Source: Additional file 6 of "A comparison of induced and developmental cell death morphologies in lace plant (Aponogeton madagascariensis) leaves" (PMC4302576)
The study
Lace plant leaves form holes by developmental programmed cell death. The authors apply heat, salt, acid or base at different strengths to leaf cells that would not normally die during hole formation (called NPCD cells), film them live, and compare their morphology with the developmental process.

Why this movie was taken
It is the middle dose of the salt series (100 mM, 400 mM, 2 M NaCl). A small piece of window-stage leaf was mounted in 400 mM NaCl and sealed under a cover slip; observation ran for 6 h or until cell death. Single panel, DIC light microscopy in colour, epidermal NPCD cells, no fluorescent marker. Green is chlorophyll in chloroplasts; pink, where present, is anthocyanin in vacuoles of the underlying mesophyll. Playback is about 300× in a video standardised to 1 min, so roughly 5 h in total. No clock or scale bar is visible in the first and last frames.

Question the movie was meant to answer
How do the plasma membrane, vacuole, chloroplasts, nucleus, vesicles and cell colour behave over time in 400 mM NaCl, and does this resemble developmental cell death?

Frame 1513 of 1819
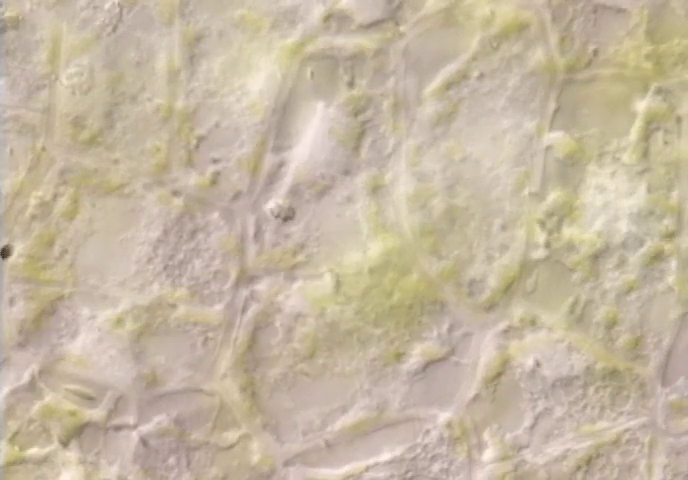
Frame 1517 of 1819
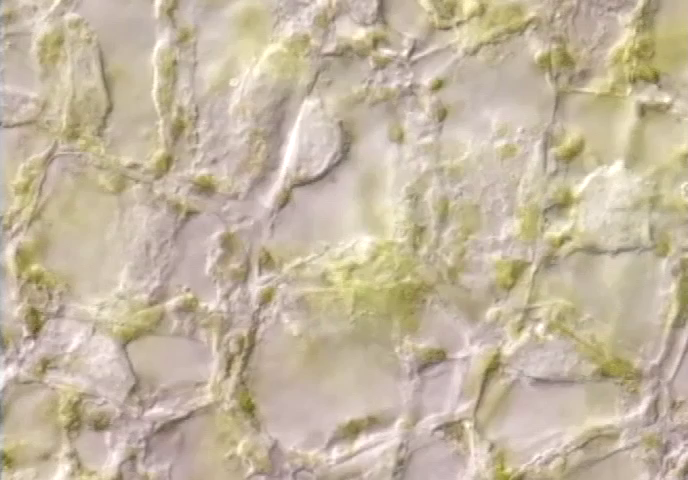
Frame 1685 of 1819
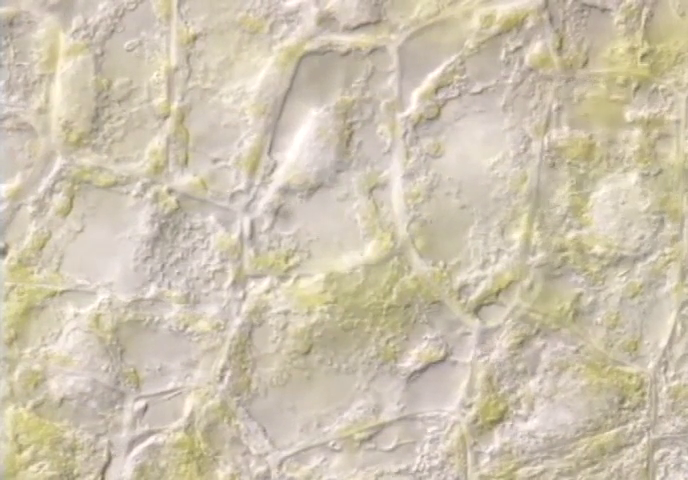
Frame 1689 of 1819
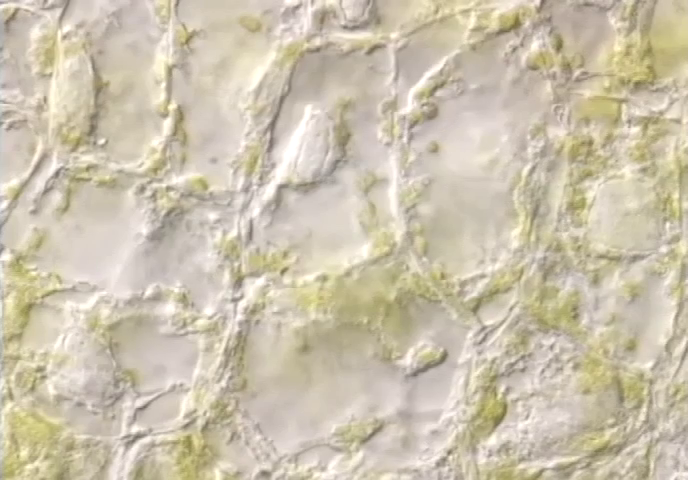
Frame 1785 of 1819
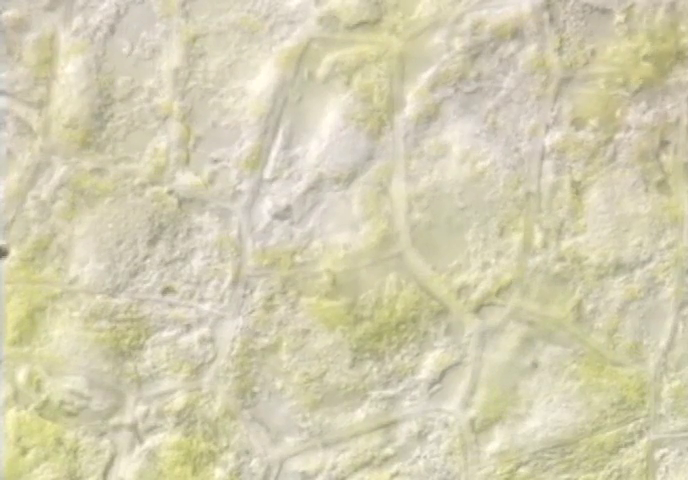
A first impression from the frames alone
Abrupt, separate collapses run from the edge of the field toward the central cell, and two wall-sharing cells fail almost together at the end. Frames: collapse order is lower left edge (about 1590), lower right (1653-1665), right (1673-1685), left pair (1697-1721), then lower central and central within a minute or two of each other. Each burst is much shorter than the intervals between most of them, and walls stay still. Inference: the sequence could be chance, a front of salt or oxygen depletion under the sealed cover slip, or a signal or pressure change passing between neighbours. The near-simultaneous last pair shares a wall. The neighbour that probably lost its compartment earlier (1437-1517) does not fit a simple inward front.

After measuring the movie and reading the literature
Salt-stressed leaf cells collapse one by one
Late in strong salt, eight measured leaf cells collapsed inside at separate moments over roughly 25 minutes; the apparent march from edge to centre vanishes when two omitted cells are counted, and nothing shows that one cell triggers the next.

The tests that would show a front or a relay failed or could not be run. The inward order fails when every timed cell is counted, and a viability dye, perfusion, blocked plasmodesmata or a second 400 mM movie are not available.

What is seen is simpler. After hours in salt, 8 of 8 listed regions are quiet and then abruptly rearrange, at separate times between about frames 1585 and 1749. Difference maps show one cell outline lighting up at a time, at 2.4 to 9 times the field's background activity. Refocusing makes whole-field jumps at other frames, so the bursts are not a focus artefact. Some are not single clean events: the lower-right and left lower cells had earlier bursts, and three other cells show none.

The reader's order is right for the cells it lists, and lateness there tracks closeness to the centre (0.98). But the upper-right corner bursts after the central cell and a central-right cell changed at about 1477; with both included the correlation is 0.19, p 0.32. The 1477 time is a visual estimate. The close final pair is expected by chance, although lower central does start beside the shared wall and leads by about 40-80 s.

Neighbours collapse closer in time than shuffled cells in the 8 regions (p 0.013) and in 11 regions of 2 M NaCl (p 0.0035). I scored both by eye after seeing the order. Adding the central-right cell removes the effect here: 87.5 frames between neighbours against 87.2 between all pairs (hand arithmetic on the same onsets). In 2 M NaCl cells again burst separately, with no inward order. In 30 mM NaOH a boundary crosses diagonally, so graded exposure or sensitivity can order neighbours in this preparation.

I therefore lean to individual thresholds with some spatial variation (50%, inferred), then chance (30%) and relay (10%). The mechanism is untested, and the water control was not viewed.

The source paper reports the collapse and its mean time, 5.32 h, and a fully sealed mount; Fig 3D shows cells out of step. It does not address order in the passages read. The nearest other work opened is the developmental death gradient in this same leaf; relayed death waves are proved in human cells. What remains new is only cell-by-cell timing in one field. Title and abstract searches found no such map for salt.

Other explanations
(1) Independent chance timing, about 30%. For: 10-cell radial p 0.32; distance-versus-lag correlation 0.05, p 0.37 for 10 cells; close last pair expected by chance. Against: neighbour lags shorter than shuffled in 8 cells (p 0.013) and in 11 regions of 2 M NaCl (p 0.0035).
(2) Neighbour triggering by pressure, leaked contents or plasmodesmata, about 10%. For: 4 of 7 successive collapses here and 5 of 10 in 2 M NaCl fall on listed neighbours (counted from the orders; chance share about 0.29); the same two p values. Against: neighbours and onsets were chosen by eye after seeing the order, a gradient gives the same statistic, and adding the early central-right cell with its three walls (central, right, lower central) removes the main-movie effect: mean neighbour lag 87.5 frames against 87.2 for all pairs (hand arithmetic on a check/26 onsets, no p value). Its neighbours waited about 194-250 frames. The central cell moves mainly across its middle, not first at the shared wall.
(3) Imaging artefact for the bursts, about 5%: bursts are cell-bounded while the field is quiet. Focus does limit which cells could be timed, and resets at 1517 and 1689 may hide onsets.
(4) Something else, about 5%.

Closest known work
Nearest opened: PMC4302576, the source (same collapses and mean time; no spatial order). PMC3466136 (opened, passages): lace plant developmental death advances as a gradient from areole centre to margin, with about 20 min from tonoplast rupture to membrane collapse; same leaf and same vacuole rupture, but developmental and over about 48 h. PMC11639682 (opened, passages): ferroptotic trigger waves in human cells, about 5.5 um/min, relay proved by perturbation; it also states that ordinary bystander effects reach 2-3 cells. Not opened, search summaries only: PMC13503882 (spread of ferroptosis), PMC5128010 (vacuole rupture in salt-treated rice). Left as new: only the cell-by-cell timing of salt-induced collapse in one field, 8 regions, with no demonstrated pattern.

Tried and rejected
Edge-to-centre front: 0.98 in 8 cells, 0.19 in 10, 0.06 in 2 M NaCl. Planar front: p 0.19. Last-pair synchrony as coupling: expected by chance. Neighbour lag as robust evidence: lost on adding the central-right cell (hand arithmetic). Focus resets as the source of bursts: rejected. Tests that could not be run: causal tests (viability dye, perfusion, blocked plasmodesmata), a second 400 mM movie, a blind second scoring of onsets and neighbours. The first all-movie script gave no output and was rerun; straight bars in its maps are caption text and were ignored.

